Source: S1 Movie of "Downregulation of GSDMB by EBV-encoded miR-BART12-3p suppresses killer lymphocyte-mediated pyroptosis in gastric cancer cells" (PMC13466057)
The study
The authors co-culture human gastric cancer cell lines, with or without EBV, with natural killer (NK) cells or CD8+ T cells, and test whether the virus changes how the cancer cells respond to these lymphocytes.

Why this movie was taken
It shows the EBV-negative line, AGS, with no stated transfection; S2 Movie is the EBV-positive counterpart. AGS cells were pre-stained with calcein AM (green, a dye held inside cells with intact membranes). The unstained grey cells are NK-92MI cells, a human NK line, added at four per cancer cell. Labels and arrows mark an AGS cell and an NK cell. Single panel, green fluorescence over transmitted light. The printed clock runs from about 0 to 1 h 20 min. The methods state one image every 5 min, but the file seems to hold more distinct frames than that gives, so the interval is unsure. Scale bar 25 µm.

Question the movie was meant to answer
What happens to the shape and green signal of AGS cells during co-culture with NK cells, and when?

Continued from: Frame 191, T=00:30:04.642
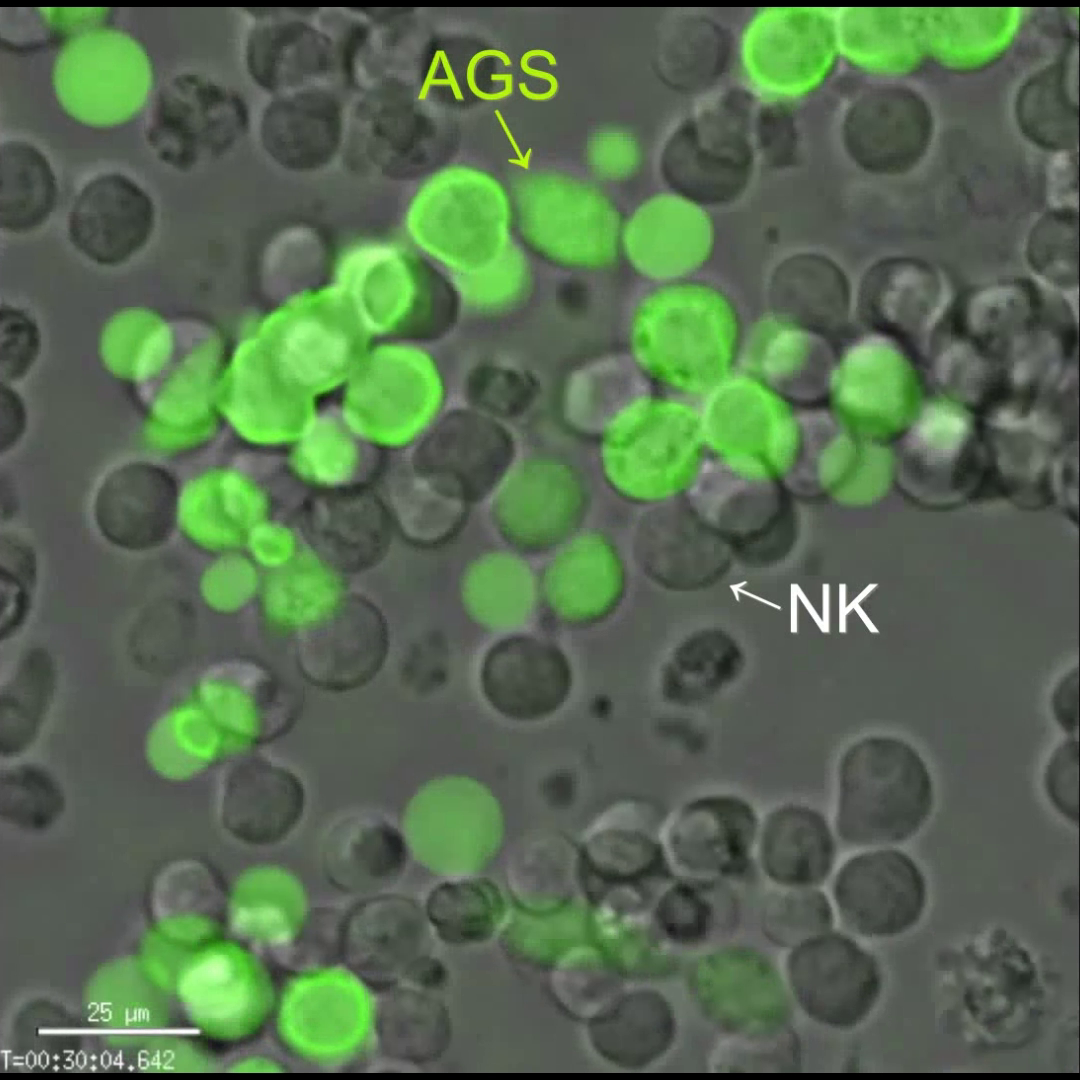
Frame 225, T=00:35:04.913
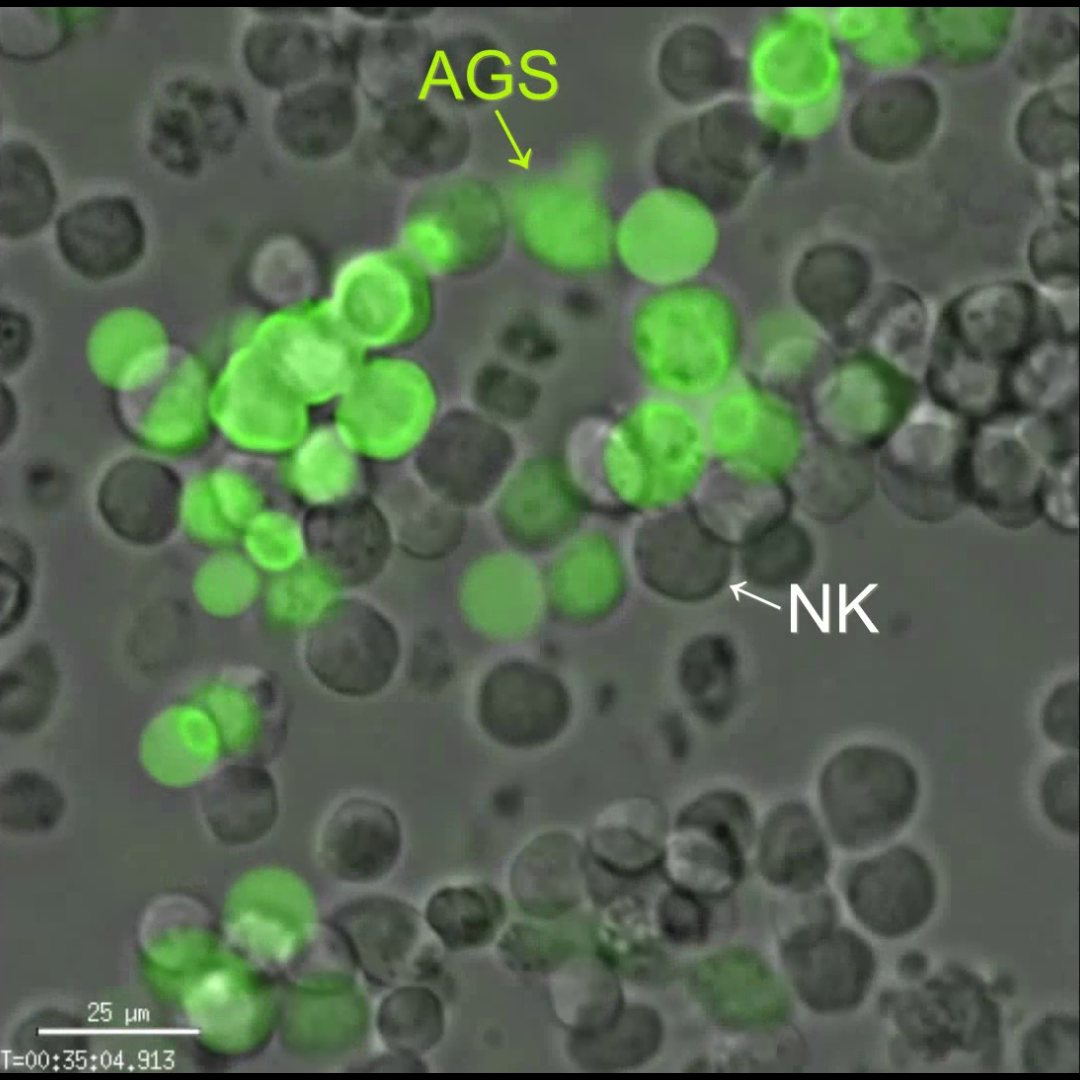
Ballooning is now ending in rupture for several AGS cells. The large round cell beside the labelled AGS cell lost most of its recorded calcein signal in one five-minute step as its bulge vanished, while its body stayed in place as a granular outline. Body and bleb share one cytosol, so a tear anywhere, most likely in the thin bleb wall, would drain both. A small bright remnant may be a resealed fragment. The round cell near the bottom left and one beside the NK cluster also dimmed in place. The large balloon near the bottom vanished as the elongated AGS cell from whose process it grew fell to less than half its brightness, and the upper sphere vanished as the edge cell touching it dimmed, so both probably burst with their parent cells. In other work, the protein NINJ1 completes rupture of swollen cells (PMC12547243), but nothing here reports it.

Others are still swelling: the sphere beside the labelled cell widened from about 13 to 15 µm, and a cell in the central group has a small bright core within a broader, paler body, probably as cytosol enters a balloon. The labelled cell's bud looks blurred and lies closer to its body, probably through a shift in place or focus, but the cell keeps its dye, as does most of the left cluster.

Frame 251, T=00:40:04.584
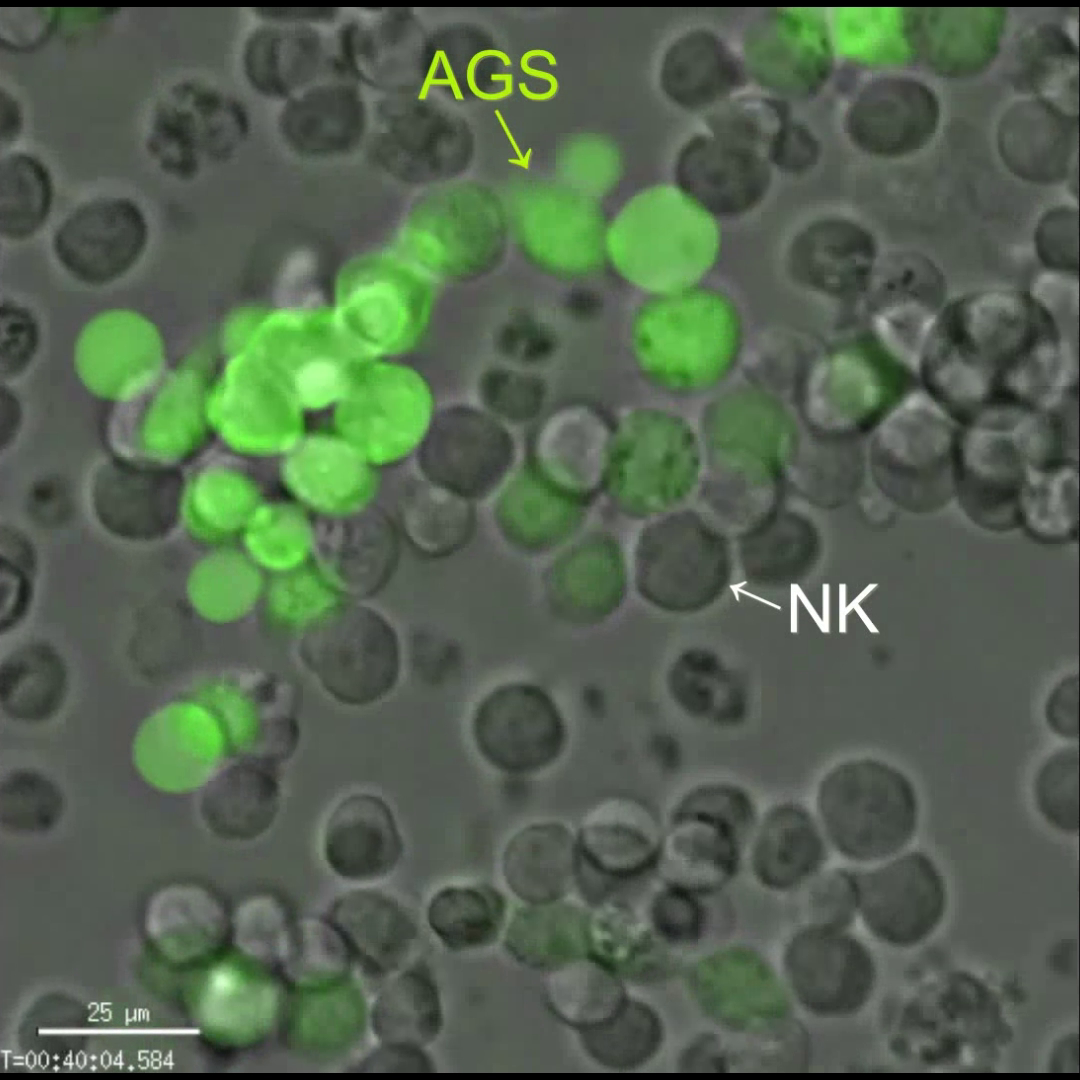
Rupture is spreading through the central AGS group, and it follows the same sequence in several cells: balloon, then abrupt dye loss. The AGS cell next to the labelled NK cell loses most of its calcein, leaving a round, granular body, and the hazy dye-filled bulge between it and its neighbour vanishes. That neighbour, the cell with the bright core, dims as the core is lost. The paired cell and 13 µm balloon below them, one at the top edge and one at the bottom left follow suit. Bulge and body fading together in one step supports a shared, torn cytosol over drift or focus. The faint calcein left in these bodies is probably dye that is bound or still leaking out.

Other AGS cells are at an earlier stage. The labelled cell's bud, blurred five minutes ago, is now a distinct sphere about 9 µm wide, the sphere beside it has grown from about 15 to 16 µm, and two at the left from 12 to 13 µm. The labelled NK cell stays in place. The left cluster, still bright, is now swelling too, so its cells are probably delayed rather than spared.

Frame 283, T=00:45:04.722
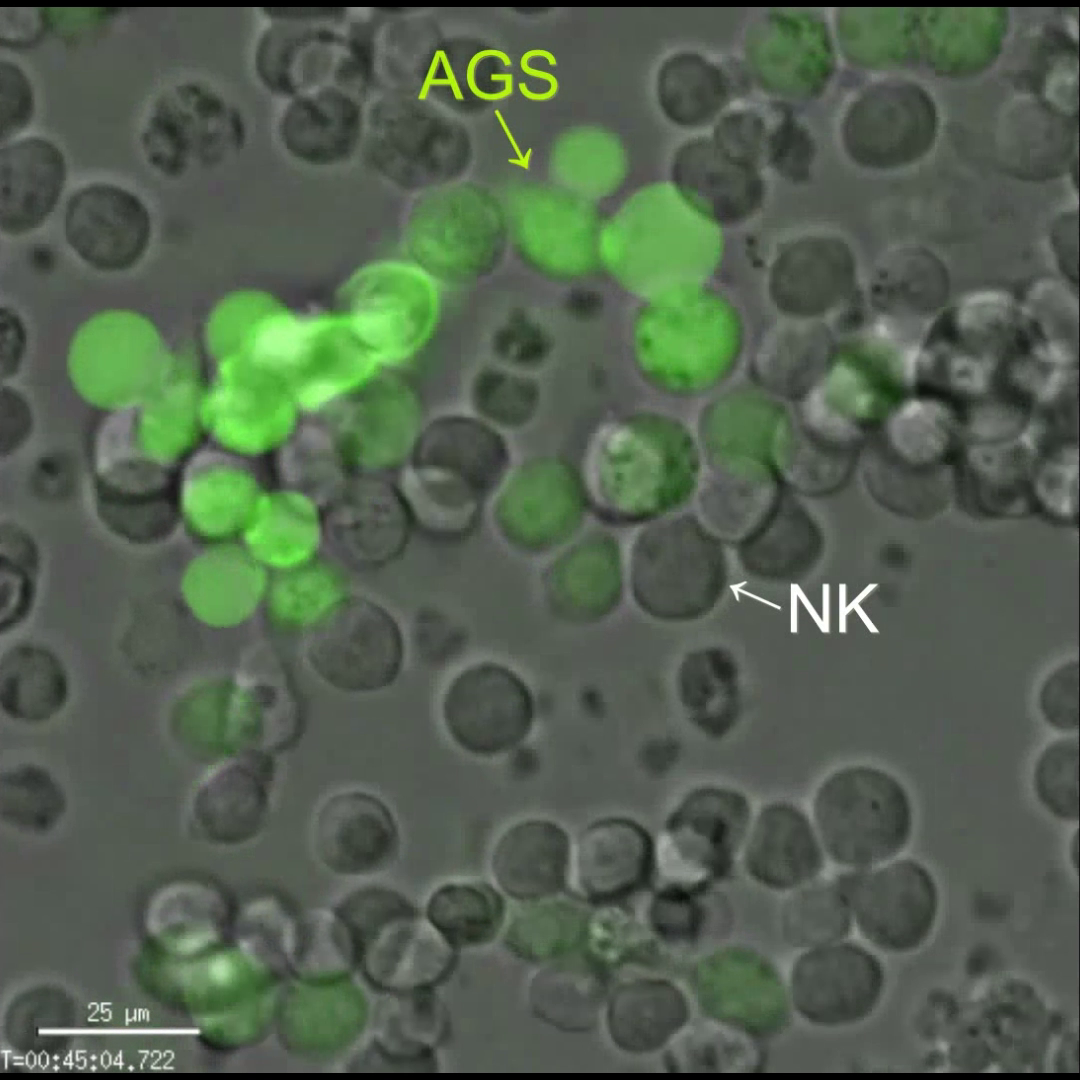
The delayed left cluster is now lysing, which supports the earlier view that its cells were not spared. Its right-hand AGS cell, round and brightly stained at 40 minutes, loses most of its calcein in one step but leaves a faint body in place, so leakage fits better than drift. The balloon just below it, which had grown from a bud at 20 minutes to about 13 µm, vanishes in the same step, so it probably belonged to that cell and shared its torn cytosol. The pair below the cluster loses its balloon as the adjoining body fades, and a bright cell at the top edge dims too.

Elsewhere, AGS balloons are still inflating: the labelled cell's sphere grows from about 9 to 11 µm, its large neighbour from 16 to 17 µm and the far-left one from 13 to 15 µm. Continued water influx probably stretches these walls toward rupture, yet their dye shows they still hold. This staggered timing may reflect different attack times or repair capacity. One unstained, probably NK, cell now overlaps an already dimmed AGS body, so contact need not mark a fresh attack.

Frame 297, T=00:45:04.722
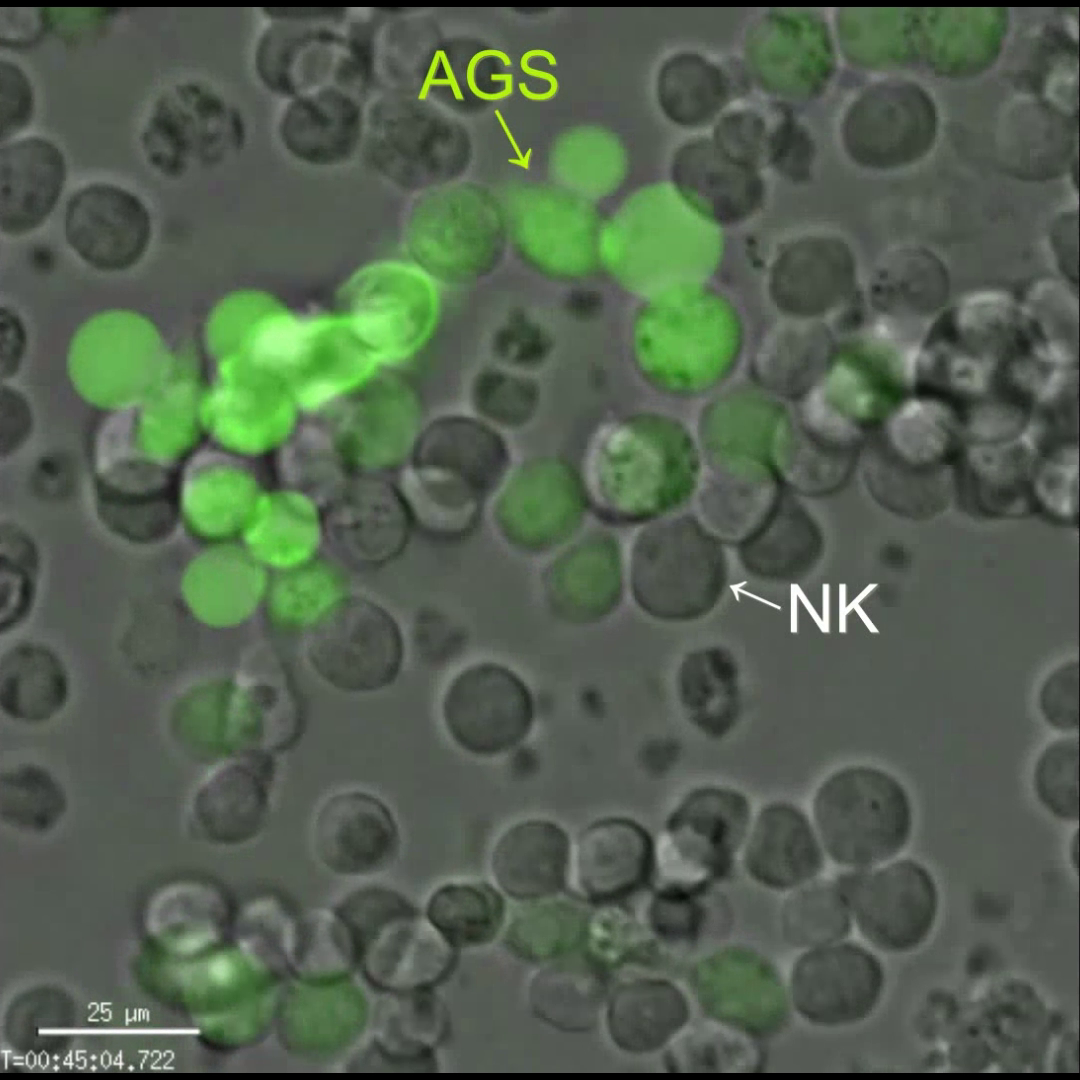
The cells have not advanced: the clock still reads 45 min 5 s, and every AGS balloon, dimmed body and NK contact is unchanged, so this is the same recorded moment held on screen. The steady size of the labelled cell's sphere and its large neighbour therefore does not mean that swelling has stopped, and the bright left-cluster cells have not survived any longer.

The hold also leaves open why the lysed AGS bodies keep some calcein. If the dye is still leaking through small pores or a partly resealed tear, these bodies should fade further by the next recorded moment; a stable signal would favour dye bound to, or trapped within, internal compartments. For the cells still ballooning, abrupt loss from body and sphere together would again point to one shared, torn cytosol.

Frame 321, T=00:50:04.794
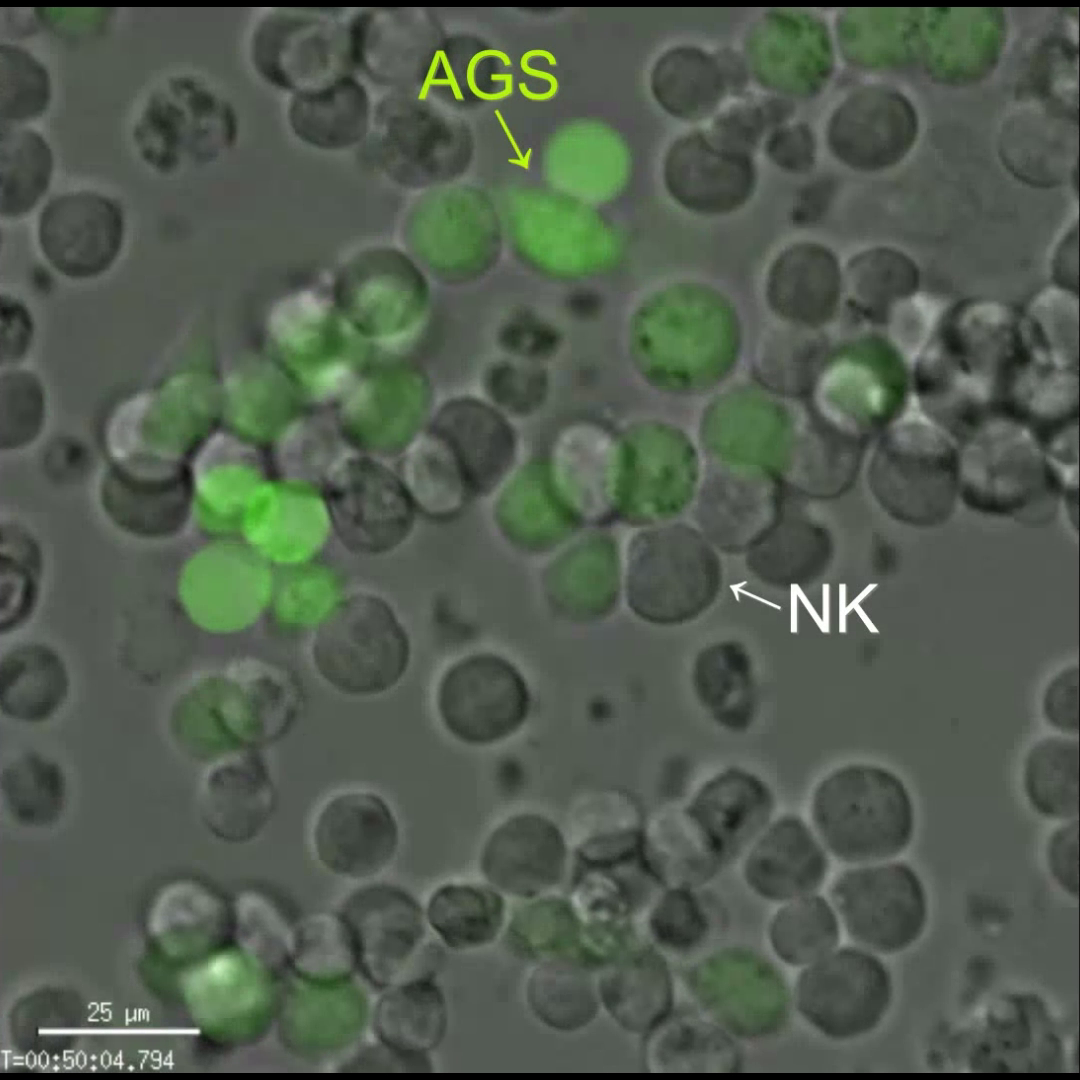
The left AGS cluster has now largely lysed: in one five-minute step its brightest cells lose most of their calcein and the 15 µm balloon at its far-left edge vanishes, leaving faint bodies among unstained, probably NK, cells. The losses could have been staggered between images. The 17 µm sphere beside the labelled AGS cell also disappears as the granular cell below it dims in place. The labelled cell keeps most of its dye, so that sphere probably belonged to the lower cell, and abrupt dye loss is confined to cells sharing a torn cytosol.

Two balloons persist elsewhere. The labelled cell's own sphere grows from about 11 to 13 µm, and one below the cluster from 12 to 14 µm, so water is probably still entering. Beside the latter, its small neighbour, another AGS cell and a 13 µm sphere attached to that cell keep their dye. The central bodies that lysed earlier barely fade further, which favours residual calcein that is bound or trapped in internal compartments over continuing leakage.

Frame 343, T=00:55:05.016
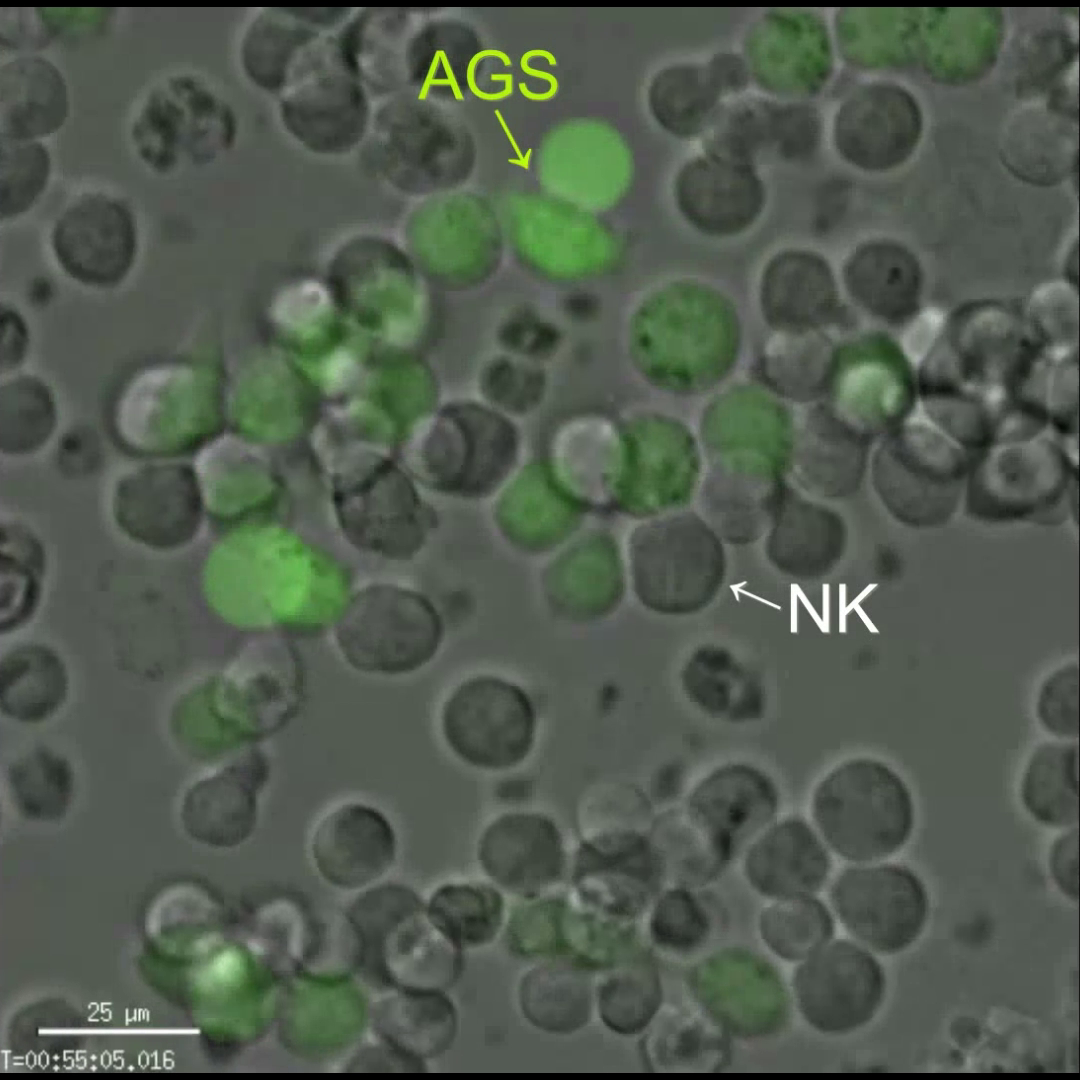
Few AGS cells still hold much dye, and another has lysed. Just above the balloon below the left cluster, an AGS cell dims to a faint body beneath an unstained, probably NK, cell, while the even sphere attached to it, which had grown from about 7 µm at 30 minutes to 13 µm, vanishes. Their joint loss suggests that the sphere was a balloon sharing the body's cytosol.

The remaining balloons are still inflating: the one below the cluster grows from about 14 to 16 µm and now overlaps its small neighbour, and the labelled cell's sphere grows from about 13 to 14 µm. The small neighbour is probably the balloon's parent body; it looks wider and granular, as if swelling too. The labelled cell's body has dimmed by about 40% since 30 minutes, yet body and sphere together lose almost no dye in this step, so calcein is probably moving into the sphere rather than out of the cell. Most earlier-lysed bodies hardly fade, again favouring bound or compartment-trapped calcein, but the body beside the labelled cell, which lysed within the last ten minutes, fades by another third, as if still draining.

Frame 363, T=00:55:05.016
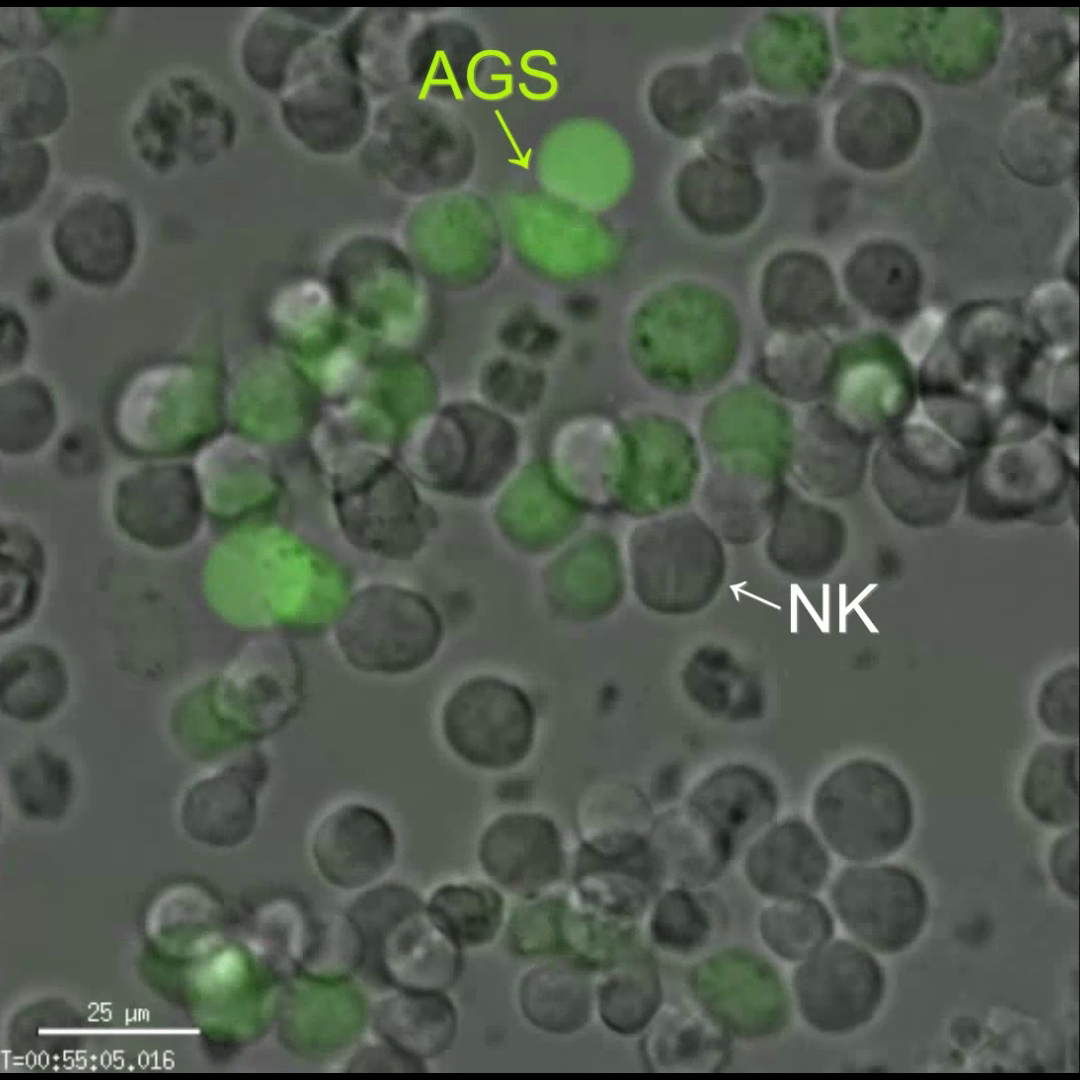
The cells have not moved on: the clock still reads 55 min 5 s, and every AGS balloon, dimmed body and NK contact is unchanged, so this is the same recorded moment held on screen. The labelled cell's 14 µm sphere and the 16 µm balloon below the left cluster have therefore not stopped swelling, and their bright bodies have not survived any longer.

The held image does show how the dead AGS cells ended up. Most dimmed bodies remain single, round and granular rather than broken into many small dye-filled fragments, which fits swelling and membrane rupture better than completed apoptotic fragmentation. Granzyme-driven caspases could still have acted first, because calcein cannot report them. If the two remaining ballooned cells follow the others, body and sphere should lose dye together.

